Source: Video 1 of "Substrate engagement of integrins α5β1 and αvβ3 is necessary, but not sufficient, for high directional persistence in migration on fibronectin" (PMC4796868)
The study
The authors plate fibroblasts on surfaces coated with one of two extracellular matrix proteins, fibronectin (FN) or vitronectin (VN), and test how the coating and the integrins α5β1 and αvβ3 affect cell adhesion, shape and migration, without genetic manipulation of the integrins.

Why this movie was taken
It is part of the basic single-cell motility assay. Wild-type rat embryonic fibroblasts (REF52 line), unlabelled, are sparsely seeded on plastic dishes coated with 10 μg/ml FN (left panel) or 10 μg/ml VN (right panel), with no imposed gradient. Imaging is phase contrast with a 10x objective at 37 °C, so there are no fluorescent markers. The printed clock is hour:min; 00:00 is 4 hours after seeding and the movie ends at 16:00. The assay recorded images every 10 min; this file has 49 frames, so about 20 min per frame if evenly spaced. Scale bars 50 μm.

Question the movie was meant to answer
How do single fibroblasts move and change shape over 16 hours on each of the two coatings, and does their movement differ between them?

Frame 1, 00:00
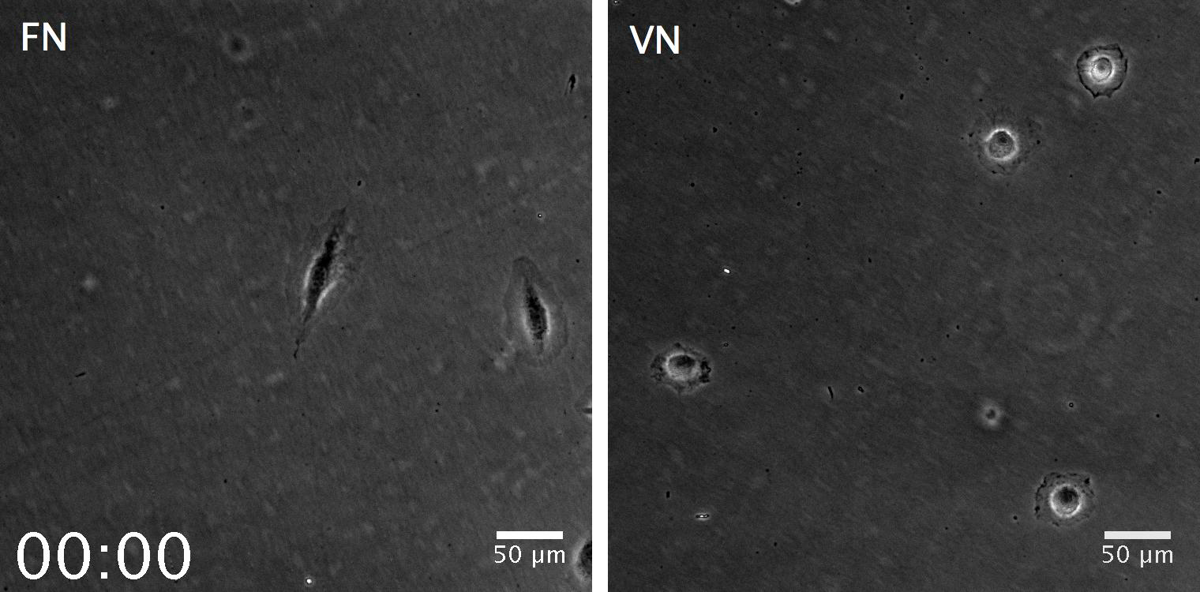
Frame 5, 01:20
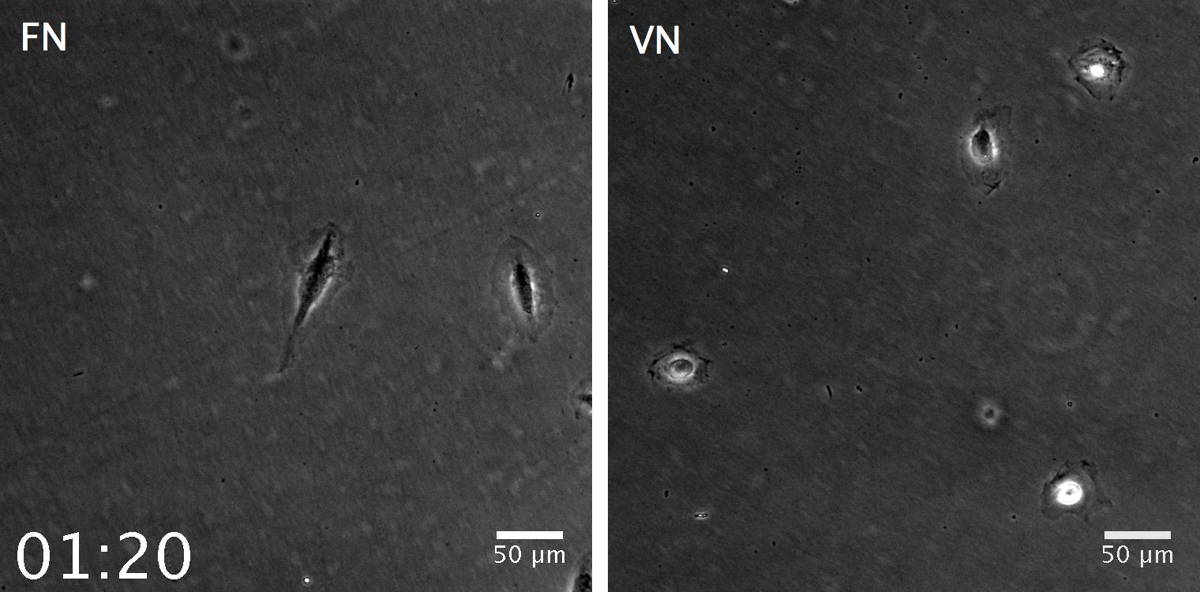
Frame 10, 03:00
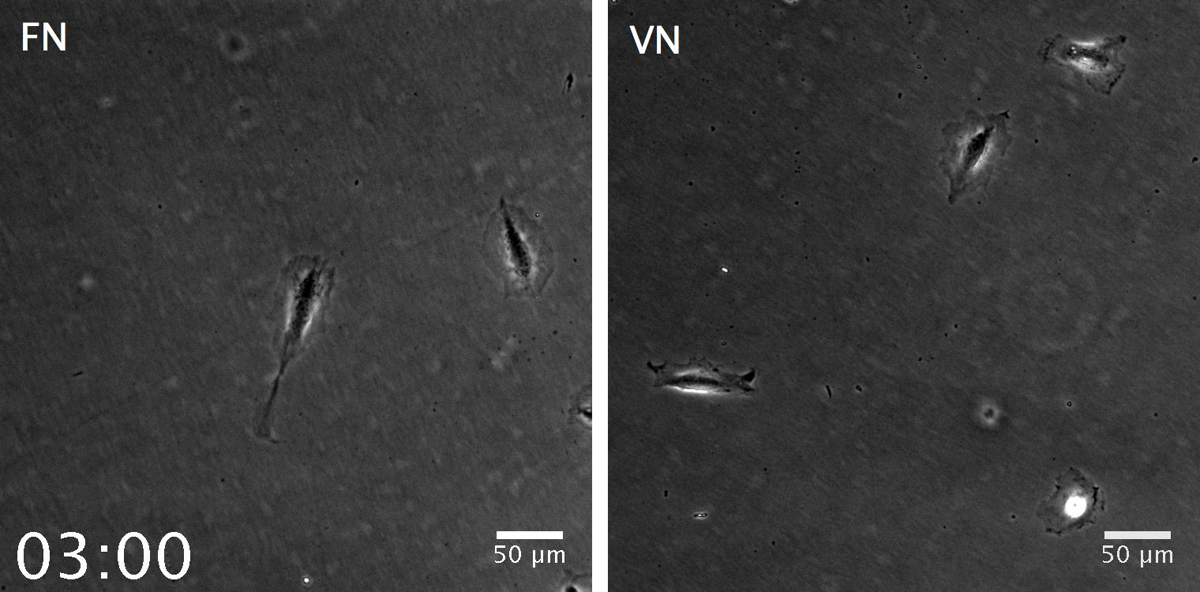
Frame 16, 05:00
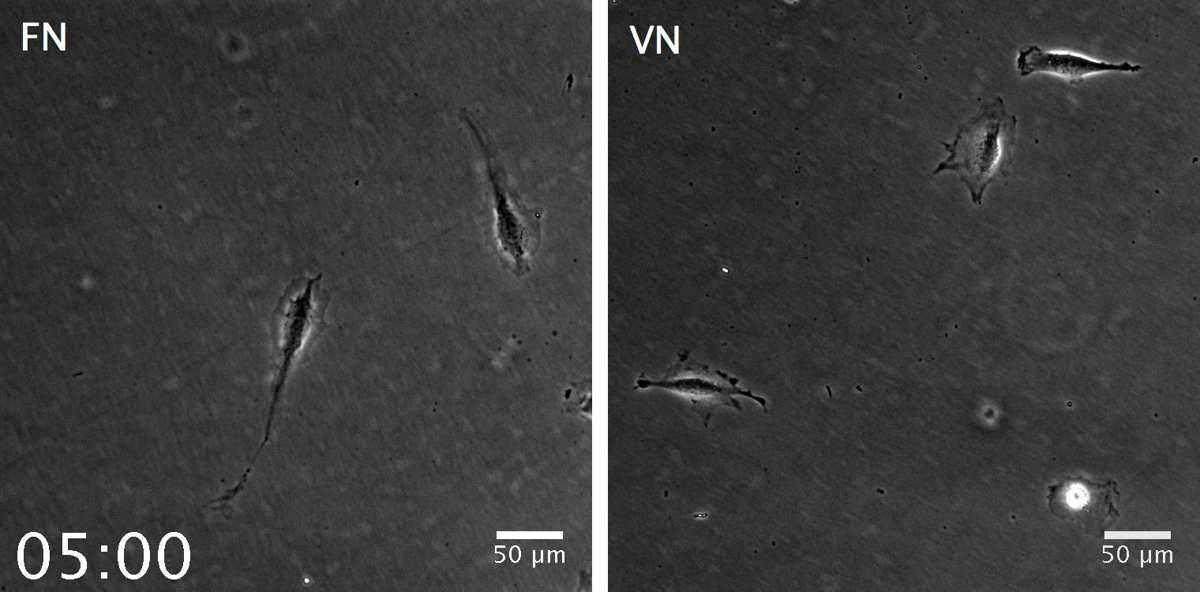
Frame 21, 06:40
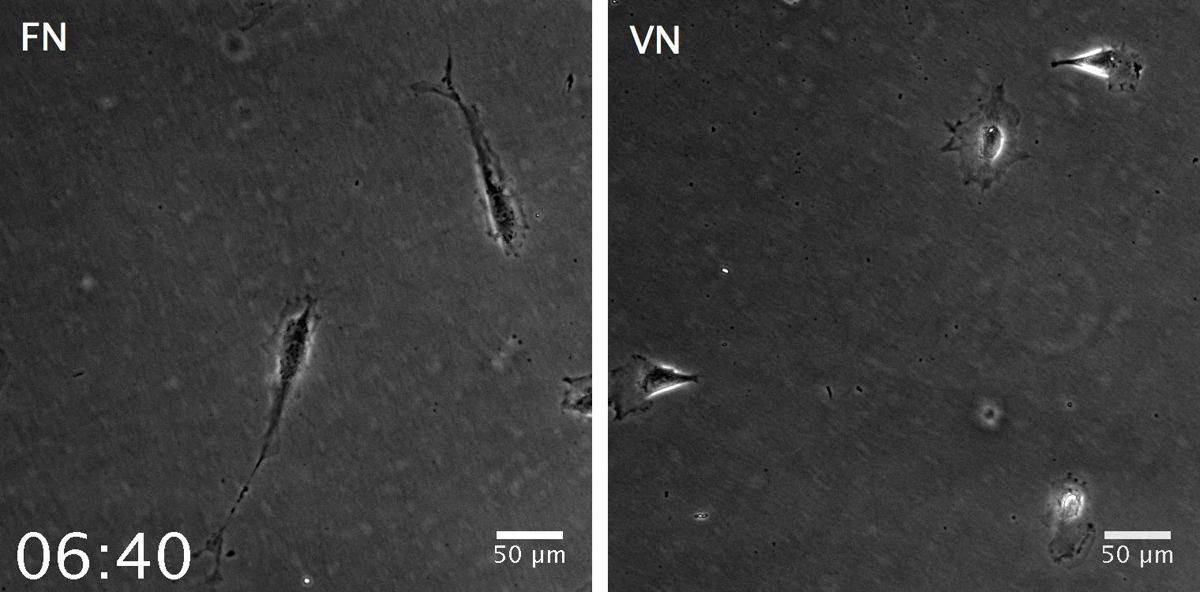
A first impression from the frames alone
Two late-arriving FN cells each move into the abandoned path of an earlier cell and take up its heading. Seen by eye: the right-edge cell enters obliquely (about 09:00-11:20). By about 12:00-13:20 it reaches roughly where the right-hand cell sat at 00:00, its process turns steeper, and by 16:00 its body has followed approximately the line that the right-hand cell took during the first hours, in the same direction. The uppermost cell sends its process downward into the area of the central cell's original upper end (about 13:40-16:00), again with the same heading and offset by perhaps 10-20 μm. Both late arrivals that can be followed do this, about half a day after the first cells. Known: migrating cells can leave retraction fibres, membrane remnants and secreted matrix. Inference: persistence on FN may be partly shared through trails, so the tracked cells may not be independent. Only two cases in a small field. Aligned scratches, coating streaks, the small fixed patch near the right-hand cell's start, or chance could give the same overlap.

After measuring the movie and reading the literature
One cell crosses another's old ground; trail-following unproven
In this film one of two supposed follower fibroblasts later crosses ground an earlier cell had left, parallel to its path but drifting off it, and the overlap is no more than two neighbouring cells moving in similar directions would give by chance.

The claim is that two fibroblasts arriving late on fibronectin each take over the abandoned path and heading of an earlier cell. One of the two partly fits; neither retraces a path. The overlap that does exist fails the fairest test available here.

The right-hand cell moves up and left at -17° from vertical. The right-edge cell later moves at -21.6° over similar ground. Its body comes within 10 µm of the first cell's track, then drifts to 16-19 µm on its left, so the lines are parallel and separate. About 70% of its late area falls on ground the first cell swept. That beats random placement (12%) and local shifts with free rotation (35%, p=0.04). But the second p value rises to 0.08-0.18 in most other mask and time settings, and if the cell keeps its axis and only its place is shifted, p is 0.22-0.32 in all six settings. The position adds nothing beyond two near neighbours sharing a direction. Nor is this a late arrival: a cell sits at that entry point by frame 2, about 65 µm from where the first began. Its axis began turning, from -57° to -45°, with at most 9% of it on the first cell's early ground; a later turn, from -42° to -35°, does accompany rising overlap.

The upper cell does not follow. It heads 28° away from the central cell's heading, and its body stays over 110 µm from that cell's track. Only a process tip reaches the vacated area at the end.

Why the right-hand pair share a direction is untested. A trail is possible: the paper shows fibronectin deposition and remodelling by these cells on FN, and footprint guidance is established in MDCK cells and for cancer cells on fibroblast tracks. But no continuous residue is visible in the old lane. A fixed background texture at -29° covers the FN field, including unvisited tiles. Three of four FN cells lie within about 10° of it; the fourth is 45° off and VN cells align weakly, so the texture is only a candidate.

The paper's motility figures pool per-cell persistence and speed and show no tracks. The three other movies opened show one or two cells per coating and cannot test this. I conclude that neighbouring persistent cells crossed the same ground (about 80%). A trail effect in this one pair is not excluded (about 10%), and nothing new is shown.

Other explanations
1. R2 responds to material left by R1 (fibronectin, remodelled coating, membrane): about 12%, 1 of 2 pairs at best. For: the paper's Fig. S1E-F shows FN deposition and remodelling on FN by 6 h; headings agree within 5°; R2's final steepening accompanies overlap. Against: overlap not above an axis-kept null (p=0.22-0.32) and sensitive to mask; no continuous trail in R1's lane in averaged frames, though thin residues could be below 10x phase resolution; dark dots there at frames 10-20 are gone by frame 22, before R2's process arrives at frame 28; R2 drifts out leftward.
2. The fixed bright patch near R1's start redirected R2: about 5%. For: R2's process touches it at about frames 29-33, when its axis begins to turn. Against: may be out of focus; n=1; untested.
3. T follows C1's trail: about 2%. Heading 28° off, body over 110 µm away, tip only at the end.
4. Drift or registration artefact: about 1%; drift under 1 px after frame 1.
Texture alignment is part of the best explanation; four cells cannot separate it from chance.

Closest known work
Nearest opened: PMC8257581 (passages). MDCK cells on micropatterned FN leave long-lived footprints with deposited fibronectin and laminin that steer their own later path, and a second batch on conditioned substrate is more persistent. Same: footprint on FN affecting later cells. Differs: epithelial, patterned, controlled.
PMC10431708 (passages): fibroblasts (CAFs) leave membrane tracks lasting days that cancer cells follow. Same: fibroblast trail, later cell. Differs: followers are cancer cells, tracks imaged.
PMC9091308 (passages): breast cancer cells follow hyaluronan- and vesicle-rich trails. Differs: cell type, trails stained.
PMC10198726 (abstract only): leader neural crest cells remodel fibronectin for followers.
PMC2995739, PMC10709656 (abstract only): contact guidance of fibroblasts by topography.
Left as new: nothing shown. One unpatterned same-type fibroblast pair would be the only new element, and it does not pass the test here.

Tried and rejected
- T as second follower: rejected on heading and body distance.
- Overlap p=0.006 and p=0.04 as evidence of following: rejected after the axis-kept null gave p=0.22-0.32 and stricter masks or the shorter R1 window gave 0.08-0.18 under free rotation.
- Turn triggered by entry: not supported. Axis -57° to -45° with at most 9% overlap; a later -42° to -35° change does accompany overlap.
- Residual trail: none continuous in R1's lane; faint fibres above C1 only, by eye.
- Texture as the sole guide: not accepted; C1 is 45° off, VN cells align weakly.
- Camera or codec origin of the texture: unlikely; axes differ between panels and from noise.
- Discarded readings: automatic R2 tips at frames 38-43 and T mask overlap, frame 39 of the timing table, a fragment after R2's centroid crossed the selection limit. R1 tracking after frame 29 is less sure.

